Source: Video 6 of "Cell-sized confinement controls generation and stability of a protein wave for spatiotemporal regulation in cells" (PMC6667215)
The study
The authors enclose purified E. coli Min proteins and ATP in cell-sized aqueous droplets in mineral oil, covered with E. coli polar lipid extract, and test how confinement and added macromolecules affect where the proteins localise over time. There are no living cells in the droplets.

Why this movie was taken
It is a control for the fluorescent tags used on MinD and MinE in other movies. Here MinD and MinE (1 µM each in the methods) are not fluorescently tagged. MinC fused to sfGFP (0.3 µM, green) binds MinD and so reports where MinD is. The droplets also contain 2.5 mM ATP and 100 mg/mL BSA, a protein crowding agent. Single green-channel view with several droplets; wide-field or confocal is not stated for this movie. The printed clock runs from 00:00 to 10:00, most likely min:s, with about 61 distinct images, so probably about 10 s apart. The scale bar length is not stated for this movie.

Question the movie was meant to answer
How is MinD, followed by sfGFP-MinC, distributed between the droplet interior and its edge, and does this change with time when MinD and MinE carry no fluorescent tag?

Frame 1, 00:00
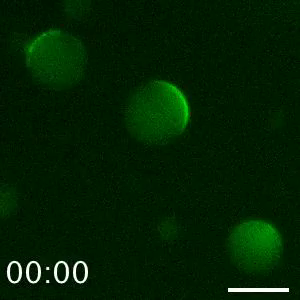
Each droplet is a cell-free compartment in which untagged MinD and MinE use ATP to partition between the crowded interior and the lipid boundary. From other work, ATP-bound MinD dimerises and inserts its amphipathic tails into membrane, recruiting more MinD. MinE then binds it, stimulates ATP hydrolysis and releases it, and MinD must exchange ADP for ATP before rebinding. This delay, with diffusion, lets MinD zones oscillate or travel. MinC is usually regarded as a passenger on MinD, but its binding site overlaps that of MinE (PMC5217063), so sfGFP-MinC is a reporter but perhaps not a wholly neutral one. The test is whether such behaviour arises without tags on MinD or MinE.

MinD is already polarised in at least two droplets. In the central droplet, sfGFP-MinC marks a crescent over roughly a third of the visible edge, while the rest of the edge is no brighter than the interior; its slightly smaller upper-left neighbour has a weaker crescent facing away from it. A third droplet shows only a graded, one-sided glow, possibly MinD on membrane out of focus. The interior signal probably combines MinC free in solution, some bound to soluble MinD, and out-of-focus membrane. The crescents point in different directions, which argues against uneven illumination, but one frame cannot distinguish a moving wave from a fixed patch.

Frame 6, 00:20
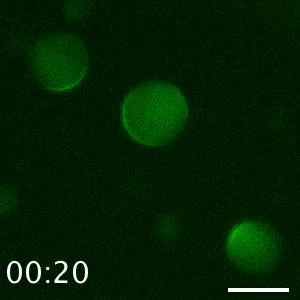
MinD is now relocating around the membrane, so the patches are dynamic rather than fixed, with no tag on MinD or MinE. In the upper-left droplet, sfGFP-MinC leaves the first crescent by 00:10, when no part of the edge stands out, and marks the opposite side by 00:20. The central droplet keeps its crescent through 00:10, then largely loses it by 00:20, as a thin, weaker rim forms on the far side and the interior brightens.

MinE is probably driving ATP hydrolysis in the old zone, freeing MinD with its MinC to recharge with ATP and rebind where MinE is sparse. Whether MinD crosses mainly through the lumen is open. The upper-left droplet's interior barely brightens while its edge is bare, and what glow remains swings counterclockwise, so some MinD may be passing over membrane above or below the focal plane. The central droplet's brighter interior could include the same membrane. The third droplet's MinD shifts only about a sixth of a turn, counterclockwise, suggesting travel along the membrane. The droplets switch at different times, so each seems to keep its own phase. One reversal cannot yet separate oscillation from a rotating wave.

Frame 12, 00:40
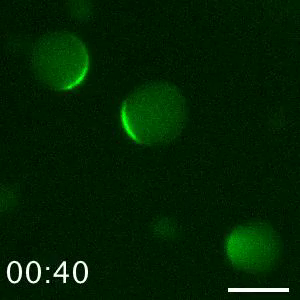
MinD is now loading onto the new membrane zone, completing the switch in the central droplet. The faint rim of sfGFP-MinC becomes a strong crescent by 00:30 as the interior dims. That paired change fits released MinD rebinding from the lumen, but it fits equally well a zone sliding into view from membrane above or below the focal plane, because the earlier interior glow was uneven, stronger toward the side being left. ATP-bound MinD probably recruits more MinD here, so a weak bias grows quickly while the rest of the edge stays depleted.

By 00:40 this zone is shorter but more intense, having drawn in from both ends. MinE may already be stripping MinD from its flanks while its centre still gains or retains protein; in E. coli cells, MinE concentrates at the MinD zone's edge and drives it back toward the pole.

The upper-left droplet's zone strengthens too, and its centre creeps counterclockwise by a few tens of degrees. In the third droplet, MinD's out-of-focus glow shifts modestly further around the edge, favouring travel there. No droplet has yet shown a full return, so a repeating cycle remains unproven.

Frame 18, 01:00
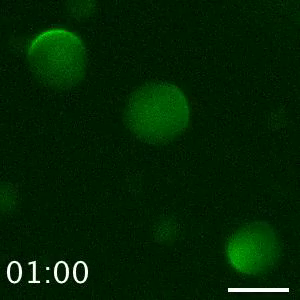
MinD has now switched sides a second time in two droplets, returning to near where it started, so untagged MinD and MinE can sustain a repeating cycle. In the central droplet, the sharp sfGFP-MinC crescent collapses to a trace by 00:50, then a barely visible rim appears on the opposite membrane by 01:00. The zone is lost at least as fast as it was built, probably because MinE accumulates in it until ATP hydrolysis outpaces MinD recruitment.

The lumen alone cannot account for the missing MinD. The edge is nearly bare now, as it was at 00:20, yet the whole droplet gives about a quarter less signal and its interior is dimmer. Much of the MinD is therefore probably on membrane far from focus, so it may be circling out of the plane instead of crossing through solution.

In the upper-left droplet, a remnant of the old zone at 00:50 is joined by a weak rim that runs counterclockwise around the side nearer the central droplet, while the other side stays bare. By 01:00 the remnant is gone and MinD concentrates at that rim's leading end, so here it passes along one side of the membrane. MinD's glow in the third droplet again moves modestly counterclockwise, so travel remains likelier than reversal there.

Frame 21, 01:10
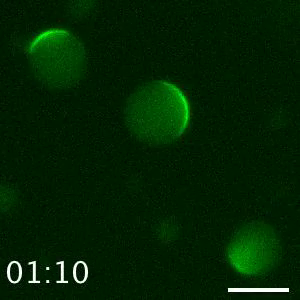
MinD is again accumulating on visible membrane in the central droplet, completing its return. The faint sfGFP-MinC rim becomes a strong crescent over about a third of the edge within 10 s, on the site and near the strength seen at 00:00, so one full cycle takes about 70 s. The same build-up took 10 s on the opposite side at 00:20-00:30, so both halves include rapid growth, which self-recruitment of MinD would explain.

The pool shared with the lumen is only part of the source. The interior dims slightly as the crescent forms, but the droplet's signal as a whole rises by about a fifth, so much of this MinD probably arrives from out-of-focus membrane. The first crossing showed a bright interior and this one a dim interior; a wave passing over the near cap one way and the far cap the other way would look like that, whereas a purely standing oscillation should look alike in both halves.

In the upper-left droplet, MinD's zone shortens and intensifies as its interior also dims. It withdraws mainly from the end nearer the central droplet while its other end holds, so its rear is still being cleared as if moving counterclockwise. MinD's glow in the third droplet advances only slightly, counterclockwise, and keeps its contrast.

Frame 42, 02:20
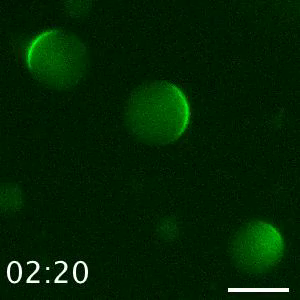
Untagged MinD and MinE sustain regular cycling in all three droplets. In the central droplet, sfGFP-MinC marks a strong crescent at 01:10, the opposite membrane by 01:40, an edge no brighter than the lumen at 02:10, and the original side again at 02:20. Matching stages recur about 70 s apart. The crescents alternate, as in a standing oscillation, but the two crossings again differ: the whole droplet is bright on the way out at 01:30 and about a third dimmer on the way back at 02:00-02:10, although the edge is largely bare both times. MinD is therefore probably circling through caps above and below the focal plane, a rotating wave seen nearly edge-on, although soluble MinD must add some interior signal.

The upper-left droplet's MinD changes direction. Having reached this side counterclockwise, it disappears at 01:30, reappears on the opposite side by 01:40, and from 02:00 moves clockwise to its returned zone. A wave whose rotation axis tips past the plane of view would reverse in this way, as would a brief standing phase.

In the third droplet, MinD travels counterclockwise through every intermediate position, covering about half the circumference in 70 s without dispersing. Probably MinE strips MinD from the wave's rear while MinD recruits more at its front.

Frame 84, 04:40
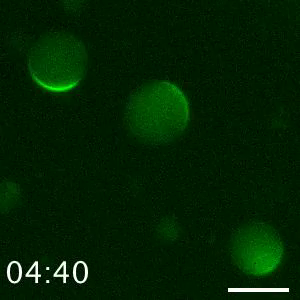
MinD now rotates clockwise in the upper-left droplet, while the central droplet still alternates but with a growing clockwise bias. From 03:10 to 04:00, the upper-left droplet's sfGFP-MinC zone slides clockwise along the membrane through more than half a turn. Its edge nearly vanishes at 04:10, but the lumen does not brighten; a weak interior glow keeps turning clockwise through the missing side until a crescent reforms by 04:30 and continues. MinD is therefore probably following a continuous tilted circuit that leaves focus on one side, with MinE stripping the rear while MinD recruits at the front.

The central droplet's crescents still form at the same two sites, with similar stages every 70-75 s, so its rhythm is stable. Its crossings are now skewed: at 03:50 a continuous rim joins the old zone to the new one along the clockwise route, and at 03:20 and 04:30 the faint interior glow returns by the opposite side, again clockwise. MinD is starting to circle in view.

In the third droplet, MinD's glow travels counterclockwise, more slowly, covering about 0.4 of a turn in 70 s. Opposite directions argue against a shared flow driving rotation. Each droplet probably sets its own direction, and its wave's orientation is not fixed by composition alone.

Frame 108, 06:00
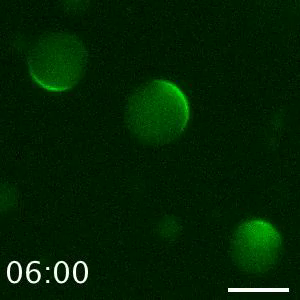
Untagged MinD and MinE keep cycling in every droplet for about another cycle, so these patterns persist rather than fading. In the upper-left droplet, sfGFP-MinC shows MinD sliding clockwise through half a turn in 40 s, with the rear withdrawing as the front extends. The zone shortens by 05:30, and at 05:40 no edge stands out from the lumen. The lumen does not brighten, however, and the remaining glow swings smoothly clockwise around the remaining side, with a trace of rim there at 05:50, before the crescent reforms across the droplet by 06:00. This repeat favours one continuous rotating wave that dips out of focus on that side over release of the whole zone into the lumen.

The central droplet's MinD returns to a similar stage after roughly 75 s, but its crossings are now visibly clockwise. At 05:10 a rim extends from a remnant of the old zone through the adjacent quarter to the new one, and at 05:50 a faint glow passes by the opposite side. MinD is therefore travelling around the membrane, with MinE probably clearing the rear flank first. In the third droplet, MinD travels counterclockwise without dispersing, covering a little over a third of a turn in 80 s.

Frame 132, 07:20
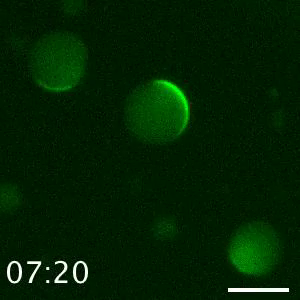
Untagged MinD and MinE keep cycling without visible weakening after seven minutes, so ATP is evidently not yet limiting, and the central droplet's MinD now circles the membrane clockwise on both legs. Its sfGFP-MinC zone strengthens by 06:10. At 06:20 a remnant persists as a continuous rim extends clockwise around the adjacent edge, before MinD concentrates on the far side by 06:40. MinD probably recruits more MinD at that flank while MinE clears the rear. The return is fainter: the edge is almost bare at 06:50, a faint rim appears clockwise of the old zone at 07:00, and a strong crescent stands near the original site by 07:20. Because the interior does not brighten while the edge is bare and the whole droplet loses about a third of its signal, MinD probably makes this leg on membrane out of focus. Its cycle remains about 75 s.

The upper-left droplet's MinD circles clockwise, is weakened at 07:00, almost lost from the edge at 07:10, and weakly reappears near its starting side at 07:20, so its turn takes nearer 90 s. The third droplet's MinD continues counterclockwise for about 0.4 of a turn without dispersing.

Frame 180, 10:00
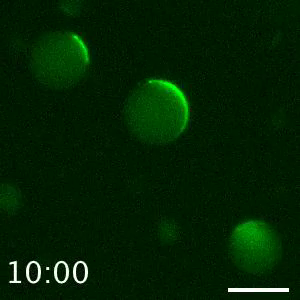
Untagged MinD and MinE now rotate almost fully within view in the central droplet, where MinD formerly alternated between two sides. From 07:20 to 10:00, sfGFP-MinC shows MinD passing clockwise through every quarter of the membrane, with the front extending as the rear clears. The circuit takes about 80 s, slightly longer than the earlier cycle of about 70 s, so the visible route changed while the rhythm slowed only a little. Either a rotating wave's axis has tilted toward the line of sight, or a standing oscillation has become a travelling one.

The rotation still looks uneven. At 08:10-08:20 the edge is nearly bare, and at 09:30-09:40 only a faint rim remains. The interior does not brighten at either time and the rim keeps moving clockwise, so MinD probably leaves focus there rather than dispersing into solution.

The upper-left droplet's MinD keeps circling clockwise in nearly 90 s, with no distinct edge at 08:50; its interior does brighten at 09:30-09:40 as MinD passes its far side. The third droplet's MinD travels counterclockwise, about a quarter of a turn in the last 70 s. Strong crescents at ten minutes imply sufficient ATP. Tags on MinD and MinE are therefore unnecessary for these patterns, although tagged MinC is present.

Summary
In these cell-free droplets, MinD and MinE cycle MinD between lumen and lipid boundary; sfGFP-MinC reports its position. From other work, ATP-bound MinD binds membrane and recruits more MinD, MinE triggers hydrolysis and release, and MinD recharges before rebinding.

MinD was already polarised at 00:00. In the central droplet its crescent alternated between two sides about every 70 s, then from about 03:00 its crossings ran increasingly clockwise, and from about 07:20 it circled the visible edge. The upper-left droplet's MinD moved counterclockwise until 01:20, crossed, and ran clockwise from 02:00 onward. The third droplet's MinD travelled counterclockwise throughout. When an edge went bare the lumen often failed to brighten, and droplet signal peaked on one crossing and dipped on the other. Much MinD therefore probably circled over membrane out of focus, so the early alternation may already have been rotation seen edge-on. Strong crescents at 10:00 suggest ATP was not yet limiting; in similar droplets such waves last at least 10 h (PMC7842281).

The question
MinD is split between the lumen and one moving zone on part of the membrane, and this distribution changes continuously without tags on MinD or MinE. Opposite crescents at 00:00 and 00:40, the returns at 01:10 and 02:20 and the kymograph's repeated bands show periodic relocation; 08:50-10:00 shows rotation. At some moments, such as 05:40 in the upper-left droplet, no membrane stands out from the lumen, but the glow still turns, so MinD is probably out of focus. In the paper's tagged BSA movie, MinD also forms alternating or circling zones, but mostly takes two minutes or more per cycle, so the tags seem to slow the cycle rather than create the pattern, unless other differences matter.

The movie answers the question clearly for these few droplets. It answers only partly how neutral the reporter is: tagged MinC competes with MinE, MinC unbound to MinD adds lumen signal, and MinE is unseen. Nor can one composition show whether BSA is required.

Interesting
1. Apparent oscillation turned into visible rotation in the central droplet, and apparent rotation reversed in the upper-left one. A tilting rotation axis explains both, and the early central droplet supports it: its total signal runs a quarter-cycle behind its side-to-side swing, as rotation predicts. A true change from standing to travelling wave is also plausible, since droplets of nearly the same mixture do this after about four oscillations (PMC9177070). I am fairly confident that MinD circulated out of plane, less that no standing phase occurred. Fast three-dimensional imaging would decide.

2. All three cycles lengthened: about 71 to 80 s in the central droplet, 74 to 89 s in the upper-left, and 170 to 213 s per turn in the third. A shared slow change, such as ADP build-up or temperature, could explain it; a mode change alone would not, because the third droplet rotated throughout. Confidence is moderate, as sampling is every 10 s and few cycles are seen. An ATP-regenerating system and temperature control would separate these.

3. The third droplet rotates in the opposite direction to its neighbours' later motion and more than twice as slowly. Direction may be set by chance or by viewing side, and speed by the protein content it captured; in tagged droplets, period did not depend on diameter (PMC13116265). I am confident about direction, moderately about speed because its membrane is out of focus. Measuring period against labelled MinE content across many droplets would test this.

